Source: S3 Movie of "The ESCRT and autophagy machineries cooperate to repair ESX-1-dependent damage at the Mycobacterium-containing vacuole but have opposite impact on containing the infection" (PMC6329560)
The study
The authors infect the social amoeba Dictyostelium discoideum with Mycobacterium marinum, a bacterium that lives in a vacuole (the Mycobacterium-containing vacuole, MCV) and can damage its membrane. They ask what the host's ESCRT and autophagy machineries do during infection and after chemical membrane damage.

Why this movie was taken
It follows one ESCRT-III protein, Vps32, together with the vacuole membrane in living infected cells. The amoebae express GFP-Vps32 (green) and AmtA-mCherry (red), an ammonium transporter that marks the MCV membrane. The bacteria are wild type; the caption calls them red, but the matching figure shows them in blue, as the frames appear to. Live confocal time-lapse, single panel; neighbouring cells are partly in view. The white arrowhead was added by the authors. The printed clock runs from 00:00:00 to 02:06:00, most likely hours:minutes:seconds; the time after infection is not stated. Scale bar 10 µm.

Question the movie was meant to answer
Where is GFP-Vps32 relative to the vacuole and the bacteria, and does this change over time?

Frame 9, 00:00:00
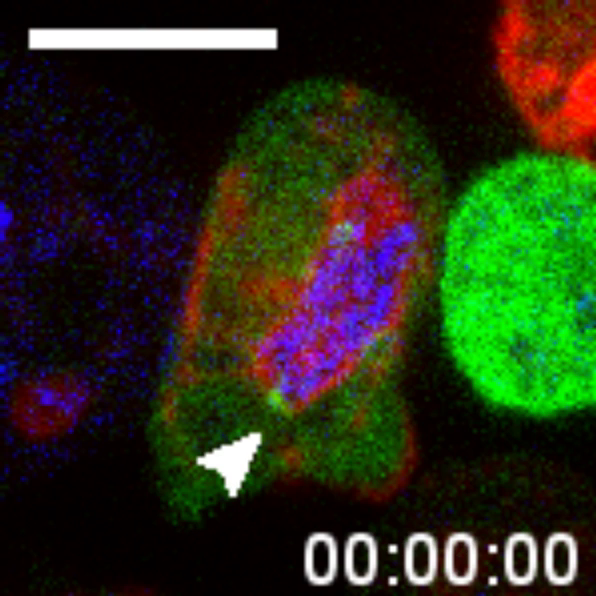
The infected amoeba at the centre houses *M. marinum* in one large MCV, about 10 µm long, and GFP-Vps32 is already concentrated at small sites on that vacuole. AmtA-mCherry outlines the compartment around a packed group of bacteria, so much of its membrane still appears to be present; AmtA also marks smaller endomembranes and parts of the cell edge.

Vps32 is the main filament-forming subunit of ESCRT-III. It normally waits in the cytosol as soluble subunits, then polymerises on membranes to constrict and cut them, for example when budding vesicles into endosomes. In other cells, ESCRT-III also gathers at small membrane wounds and helps close them. Wild-type *M. marinum* is known to damage its vacuole through the ESX-1 secretion system, so the movie tests where Vps32 assembles and how long it stays.

Here most GFP-Vps32 is diffuse and dim in the cytosol, the expected reserve pool. One focus sits at the vacuole's pole, by the arrowhead, and a second lies on its flank, close to bacteria. Such local recruitment fits repair of small injuries, but one frame cannot show damage or exclude routine ESCRT sorting. The rounded neighbour, with far more GFP-Vps32 and no obvious foci, probably just expresses more of the reporter.

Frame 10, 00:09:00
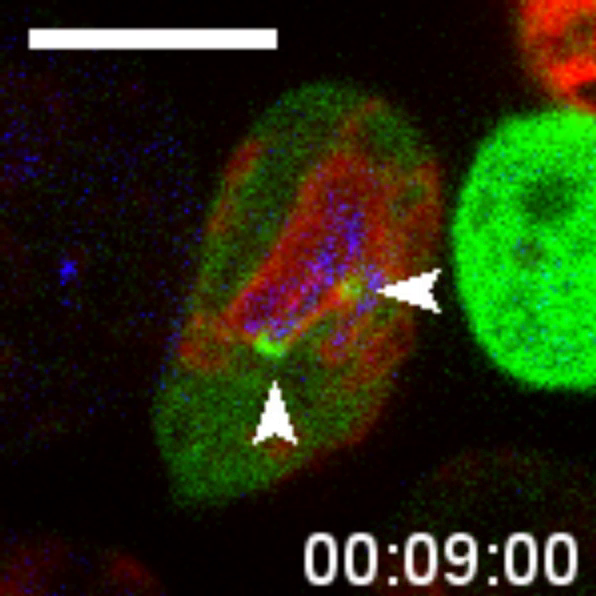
The host has more ESCRT-III at the vacuole's pole than nine minutes ago: the GFP-Vps32 focus there has become a brighter patch just over 1 µm across, still at the tip of the AmtA-lined compartment beside bacteria. It has kept its place at the pole while the vacuole shifted inside the cell, so this may be one site that has been held or refilled by fresh subunits from the cytosol. Growth alone does not mean repeated injury: in *Dictyostelium* endolysosomes damaged by LLOMe, a single treatment makes Vps32 puncta build up for about 15 to 20 minutes (PMC12757022). A change in focal plane could also add to the brightness, since far less bacterial signal is now in the section.

A second focus now sits on the flank about 4 µm away, between two groups of bacteria, on one of the most AmtA-rich stretches of the vacuole. Vps32 is therefore assembling there on or beside membrane that is still present. The earlier focus on the opposite flank is no longer visible; it may have disassembled or left the plane. The outer bacteria could lie in another lobe of the vacuole or be partly exposed to cytosol; this section cannot tell.

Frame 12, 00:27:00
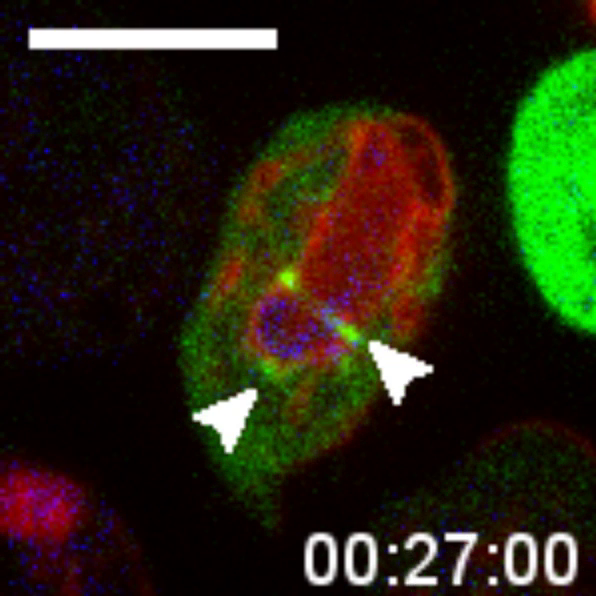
The host is moving its ESCRT-III to new places on the MCV. The bright polar patch and its flank partner had both gone by 18 min, when only a faint focus remained near the vacuole's opposite end. By 27 min GFP-Vps32 has gathered afresh at a shallow waist, where a rounded end about 3 µm across holds most of the bacteria in this section. Assembly therefore looks transient and recurrent, not one long-held polar site, though foci may also have left the focal plane.

Two bright accumulations sit on opposite sides of the waist, about 3 µm apart. One is a compact spot on AmtA-rich membrane; the other is a streak over 1 µm long that touches bacteria. A faint Vps32 line joins them across the vacuole, and a weaker patch lies along the outer side of the rounded end. AmtA shows no wall between the two parts, so they are probably one compartment. Two spots joined by a faint line could be a Vps32 ring round the bacteria or the waist, cut by the section; rings of GFP-Vps32 are seen around bacteria in another amoeba from this study. Separate small repair sites, or cytosol in a fold, would look similar. ESCRT-III pinching the vacuole in two is less likely, because its filaments usually constrict necks tens of nanometres wide.

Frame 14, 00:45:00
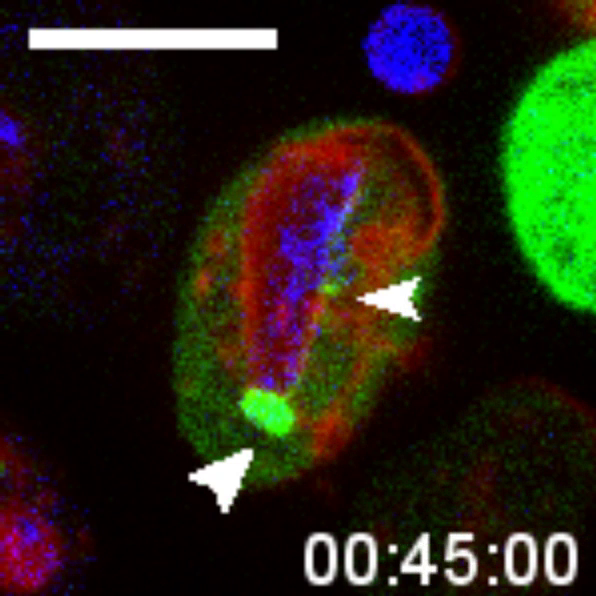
The host is now committing much more ESCRT-III to the MCV, and the main assembly site has shifted again. By 36 min GFP-Vps32 had built a bright patch about 2 µm long on the vacuole's flank, with thinner bands running along the same side for about 6 µm in all. By 45 min that flank keeps only a small focus and a thin, faint band where bacteria press against its upper part, while a cap over 2 µm long covers the pole about 5 µm away. Patch and cap are similar in size, and both saturate the detector, so the display cannot rank their brightness. The patch may have slid along the vacuole, but disassembly and fresh assembly seem likelier, since a weaker band already reached that pole at 36 min.

Patch and cap are over 1 µm thick and bulge into the cytosol from the AmtA-lined compartment. That is more than a single coated membrane would give; they probably contain many assemblies on folded or vesiculated membrane, or clumped reporter. AmtA is low within both, but strong under the lower band at 36 min, so Vps32 does not simply mark gaps in the membrane. AmtA is continuous on the opposite flank and weaker beside the upper bacteria, which could mean local damage or membrane masked by bacteria.

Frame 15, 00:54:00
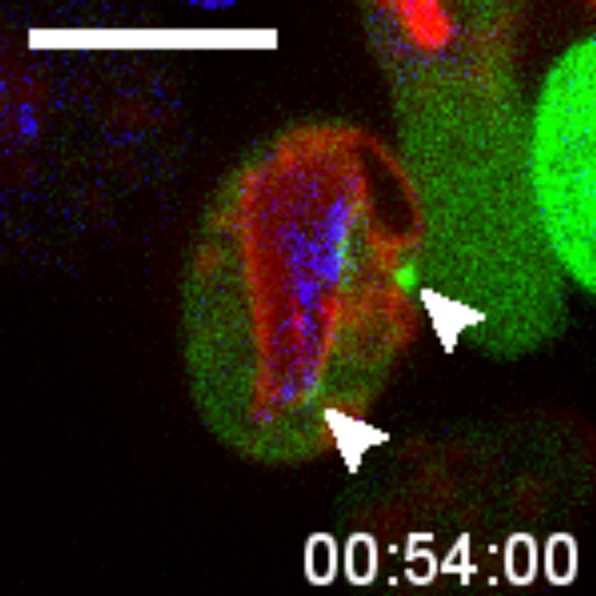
The host has cleared most of its ESCRT-III from the MCV's pole: the cap over 2 µm long at 45 min is gone, leaving only weak GFP-Vps32 beside bacteria near that end. Losing so large an assembly within nine minutes fits Vps4-driven disassembly, as known elsewhere, and argues against a permanent clump, unless the cap moved out of focus. Its loss alone does not prove that the membrane resealed.

A thin, faint Vps32 band still follows the bacteria on the upper flank, where AmtA remains weak, so assembly probably continues there. The brightest focus, about 1 µm across, now lies more than 2 µm from those bacteria, beside AmtA-positive membrane at the host's edge. It may mark another endosome, an MCV extension or material shed from the vacuole. Because a second GFP-Vps32-expressing amoeba has moved alongside, its ownership is not entirely certain, so it is weak evidence for MCV damage.

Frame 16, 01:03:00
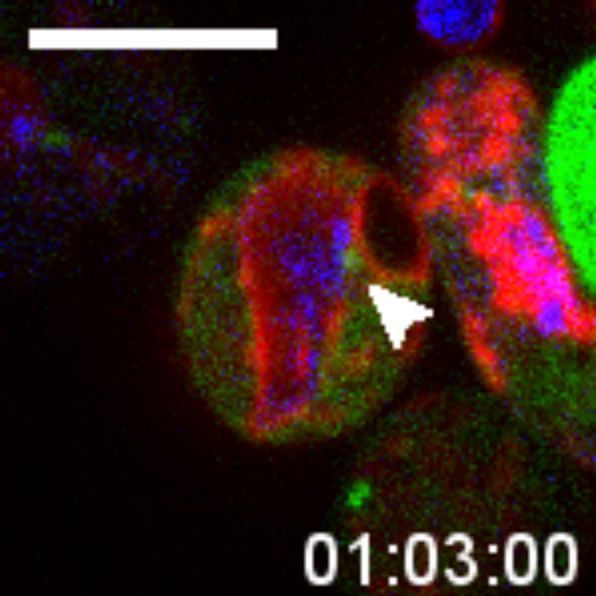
The host now keeps only a small ESCRT-III assembly on the MCV. The thin GFP-Vps32 band on the upper flank, about 3 µm long at 54 min, has shrunk to a faint focus of roughly 1 µm, still touching bacteria where AmtA is weak. That flank is the most persistent site recently, probably because damage continues there or repair is incomplete.

The pole has lost its last clear Vps32, and AmtA can be traced round most of that end beneath the bacteria. This fits resealing after the 45-min cap, though a slightly different section could look the same and AmtA cannot report leakage.

The bright focus at the host's edge has gone as the adjoining amoeba moved, so its ownership remains unresolved. Another neighbour shows a bright focus with no bacteria beside it in this plane, a reminder that Vps32 foci alone need not mark infection damage. The bacteria-free AmtA-lined vacuole has rounded against the host's edge. It is probably a macropinosome or other endosome, because AmtA marks plasma membrane, endolysosomes and phagosomes but is absent from contractile vacuoles (PMC2653498). Its dark lumen, unlike the mCherry-hazed MCV, suggests that it is young.

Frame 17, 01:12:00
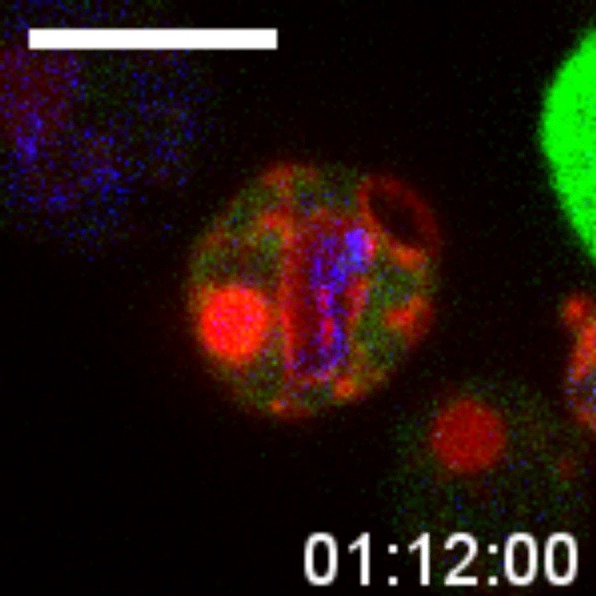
The host now has no clear ESCRT-III assembly on the MCV in this section. The faint GFP-Vps32 focus that touched bacteria on the upper flank at 63 min has gone, leaving only diffuse cytosolic signal. AmtA-mCherry now lies beside the bacteria there, where it had been weak, although the wall of the neighbouring bacteria-free vacuole adds to it. This fits a pause after repair, with subunits returned to the cytosol. However, the vacuole looks about 7 µm long instead of about 11 µm and new compartments have come into view, so the cell has probably turned or shifted in focus, and foci could lie above or below.

One new compartment, about 3 µm across, is filled with mCherry signal but holds no obvious bacteria or Vps32. It is probably a degradative endosome where the stable mCherry collects; a neighbour has a similar one. The bacteria-free vacuole persists, flattened against the host's edge and still dark inside. Its AmtA-positive wall and empty lumen continue to fit a macropinosome or early endosome that has not yet gathered digested reporter.

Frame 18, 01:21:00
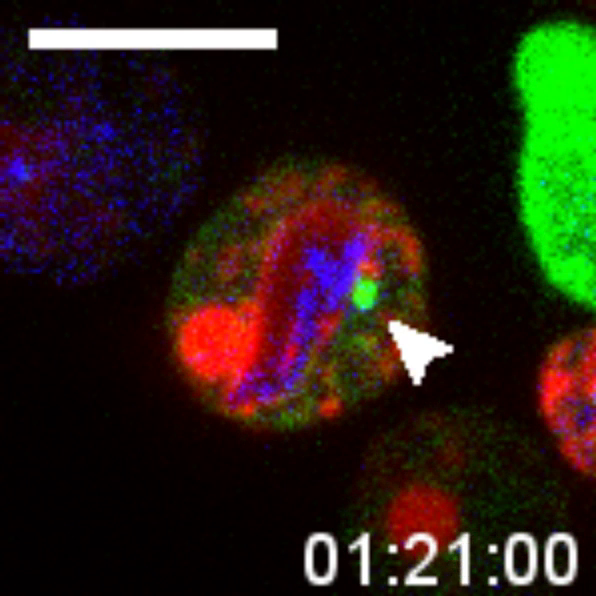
The host has resumed ESCRT-III assembly on the MCV: within nine minutes of a section with no clear foci, a compact, very bright GFP-Vps32 focus just over 1 µm across has appeared on the flank, touching bacteria. Much of the vacuole's overall layout is still recognisable, so new assembly is likelier than a focus turning into view, though that remains possible. Any pause was therefore brief, which favours recurrent local damage over one lasting repair.

The focus sits where AmtA is interrupted, between an AmtA-rich spot and the membrane farther along. Bacteria press against this flank, whereas the opposite side, lined by AmtA and separated from them by lumen, has no Vps32. That asymmetry fits damage needing close bacterial contact, as proposed for ESX-1.

The mCherry-filled compartment now abuts the MCV. The vacuole's lumen stays much dimmer, so there is no sign of full fusion. The bacteria-free vacuole no longer shows an open lumen; an AmtA-positive arc near its former place suggests that this endosome has flattened or left the plane.

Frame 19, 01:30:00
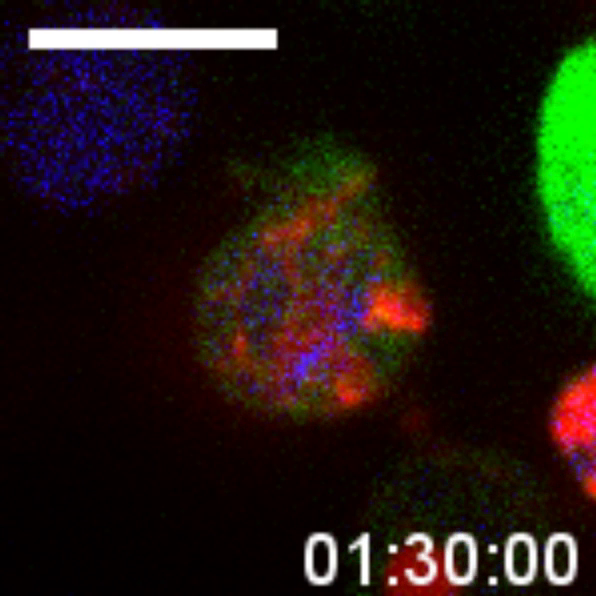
The host has no visible ESCRT-III assembly in this section, but this is weak evidence that the bright focus at 81 min was dismantled. The MCV's sharp outline, dim lumen and packed bacteria have given way to a diffuse haze with one short bacterial streak, and the large mCherry-filled compartment on the far side has gone too. Everything changing together points to the cell moving, so that the section now grazes the vacuole. Vacuole rupture or bacterial escape would not explain it as well, and the grainy bacterial signal across the cell is probably out-of-focus light. The same problem makes the "pause" at 72 min less secure than I suggested.

The amoeba is changing shape, extending a blunt protrusion with diffuse GFP-Vps32 but little AmtA. This is probably a pseudopod, whose actin-rich cytoplasm usually excludes organelles while letting soluble subunits in. An AmtA-positive strand about 5 µm long crosses its base, perhaps an endosomal tubule or flattened vacuole. An irregular, AmtA-rich compartment beside the remaining bacterial signal lacks Vps32, so bacterial proximity alone does not ensure recruitment.

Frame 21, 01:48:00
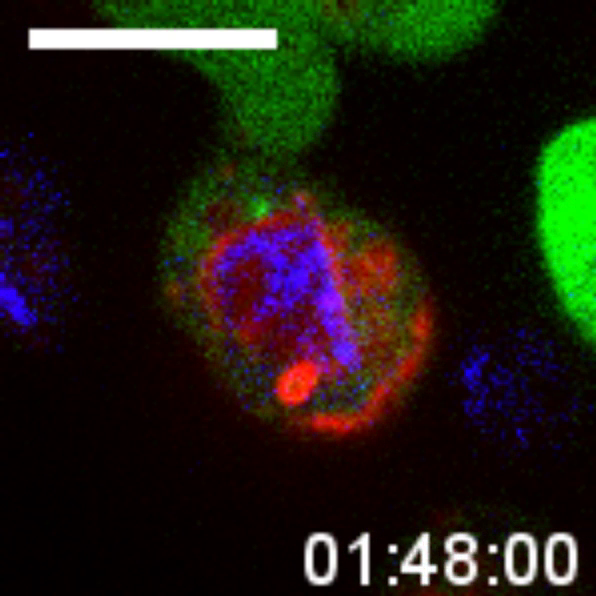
The host still holds its bacteria inside a largely AmtA-lined MCV, now with only modest ESCRT-III assembly. The vacuole's outline was returning by 99 min and is clear at 108 min, about 8 µm long, which supports my view that the section had moved and that the vacuole had not ruptured.

At 99 min the main GFP-Vps32 focus lay in the protrusion, roughly 2 µm from the MCV, so it may have been on another endosome. By 108 min a small focus, under 1 µm, sits at or just outside AmtA-positive membrane at the near pole. It could be that endosome drawn closer as the protrusion retracted, or a new small repair site. Bacteria packed along the straight flank attract no visible Vps32, even where AmtA fades at its far end; contact alone is not enough.

The protrusion contained AmtA-positive vesicles, which weakens my organelle-free pseudopod reading. The AmtA crescent spreading under the opposite cell edge is probably a flattened endosome, since AmtA does not mark contractile vacuoles (PMC2653498). A second amoeba, with about twice the host's cytosolic GFP-Vps32 and very little AmtA-mCherry, now touches the host beside the protrusion's former site.

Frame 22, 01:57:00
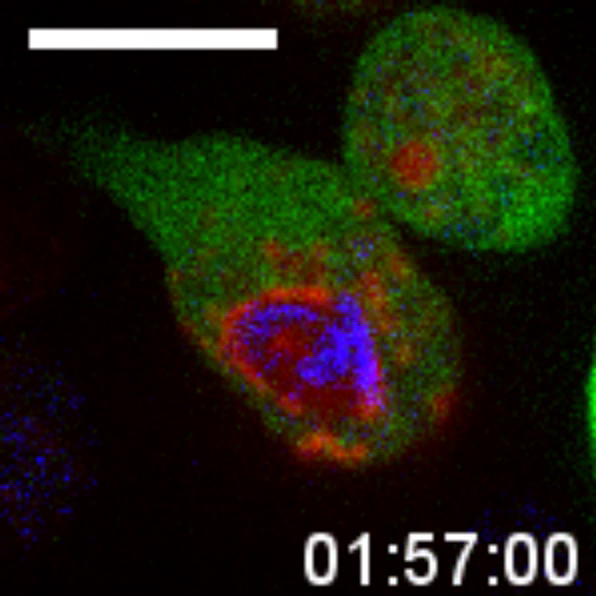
The host now has no distinct ESCRT-III assembly on the MCV in this section. The weak GFP-Vps32 focus at the near pole has gone, and the vacuole there has a strong, continuous AmtA outline. Unlike at 90 min, the MCV is sharply in focus, with bacteria and lumen both clear, so a real lull is more believable this time, although assemblies above or below would be missed.

Bacteria remain packed against one flank. AmtA is weak where they reach the upper corner, but it now shows at the flank's far end, where it had faded. That earlier gap therefore need not have been a wound. Without Vps32, the remaining gap could be an unrepaired breach or membrane hidden by the bacteria.

A broad, tapering lobe of diffuse GFP-Vps32, almost free of AmtA, now covers the host's near side. It is probably the amoeba that touched the host there at 108 min, now overlapping it: the lobe has that cell's bright Vps32 and very low mCherry, whereas the host's own AmtA-poor regions earlier kept more mCherry haze. A new host protrusion is still possible, because no boundary is resolved. The peripheral AmtA crescent has shrunk to short patches, consistent with an endosome breaking up or leaving the plane.

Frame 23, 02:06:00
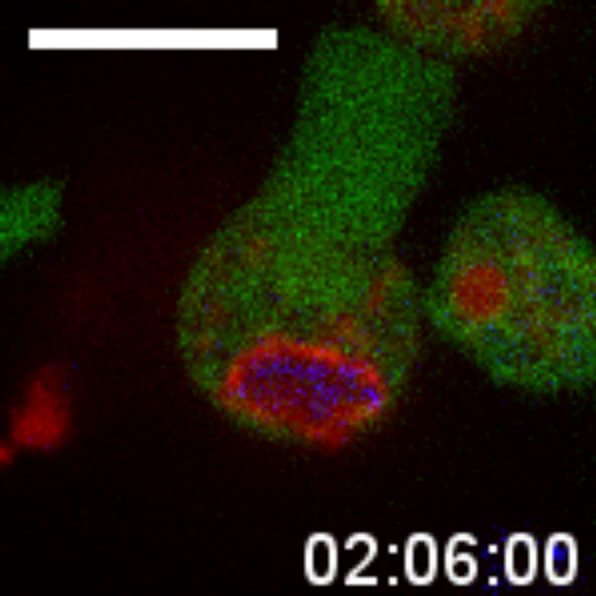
The host ends the movie with no visible ESCRT-III assembly on its MCV: GFP-Vps32 is diffuse, while AmtA forms an almost unbroken outline around a compartment about 7 µm long. The gap beside the bacteria at 117 min is no longer seen. Two successive sections without foci strengthen the case for a lull, but the bacterial signal is now weak and grainy, so this section probably misses the main bacterial mass. It cannot establish that the vacuole resealed everywhere.

A column of diffuse Vps32, about 8 µm long and almost free of AmtA, extends from the host's end opposite the MCV. It gives the look of a polarised amoeba with a pseudopod, but its bright GFP and very low mCherry still match the second amoeba that touched the host at 108 min, and the same bright Vps32 runs on into the middle of the host's body between dimmer flanks. An overlapping cell is therefore the likelier reading, although no border is visible. The neighbour carrying the mCherry-filled compartment is separate from it.

Overall, Vps32 gathered repeatedly at restricted MCV sites, often near bacteria, then vanished within minutes. That fits recurrent local repair, although damage itself was never measured.

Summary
ESCRT-III protects membranes by polymerising cytosolic Vps32 where they need constriction or closure; elsewhere, Vps4 recycles the subunits. In this amoeba, most GFP-Vps32 stayed diffuse, while restricted assemblies came and went on a bacteria-filled, largely AmtA-lined MCV. Foci were present at 0 min, and a polar patch grew by 9 min but was gone by 18. Two accumulations faced each other across the vacuole at 27 min, a large flank patch had formed at 36, and by 45 a polar cap over 2 µm long. The cap vanished by 54 min; a flank band shrank by 63, and no foci were clear at 72. A compact focus appeared beside bacteria at 81 min. The section then grazed the MCV at 90 min, a small focus lay near its pole at 108, and none was visible at 117 or 126. Repeated local injury and repair by wild-type bacteria would explain this. In later work, Vps32 dots and patches on MCVs were similarly mobile and almost absent when bacteria lacked EsxA/EsxB (PMC13712727). Here neither damage nor resealing was measured.

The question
The movie answers it partly. It shows clearly that GFP-Vps32 gathers in patches at the MCV's edge instead of coating it, often beside bacteria. AmtA at these sites varies: low in the 36-min patch, the 45-min cap and the 81-min focus, but strong at the 9-min flank focus, the compact 27-min spot and the lower band at 36 min. Vps32 therefore does not simply mark missing membrane. The pattern changes within one nine-minute interval: the cap at 45 min is gone at 54, and a focus absent at 72 is bright at 81. Exact turnover remains uncertain because this is one optical section of a moving cell, as 90 min shows, and foci could leave the plane. The resolution cannot place Vps32 on the membrane, on exposed bacteria or on an adjacent endosome. One infected cell cannot show how general this is.

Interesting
1. Bacteria often crowd one MCV flank, where AmtA is weaker and Vps32 tends to assemble (36, 54, 81 min), while the opposite side keeps AmtA and lumen. Contact may injure membrane locally, though bacteria without Vps32 at 108 min show contact is insufficient. A fall in membrane tension alone can also draw Vps32 to endolysosomes (PMC10181826). Moderate confidence in the pattern, low in its cause; test with ESX-1 mutants, a tension probe and a damage reporter.

2. The 36-min patch and 45-min cap are over 1 µm thick, far larger than a single ESCRT-III neck, yet the cap went within nine minutes. In worm skin, large wounds hold Vps32 for over an hour (PMC13762749), so a broad wound does not explain this simply; many small sites or reporter clustering could. Low confidence; compare endogenously tagged Vps32, correlative electron microscopy, and Vps4 inhibition with fast volumetric imaging.

3. At 27 min two accumulations about 3 µm apart, joined by a faint line, could be a Vps32 ring seen edge-on, like the rings around bacteria in another amoeba of this study. Low confidence, since separate sites look alike in one section; test with three-dimensional imaging every few seconds.

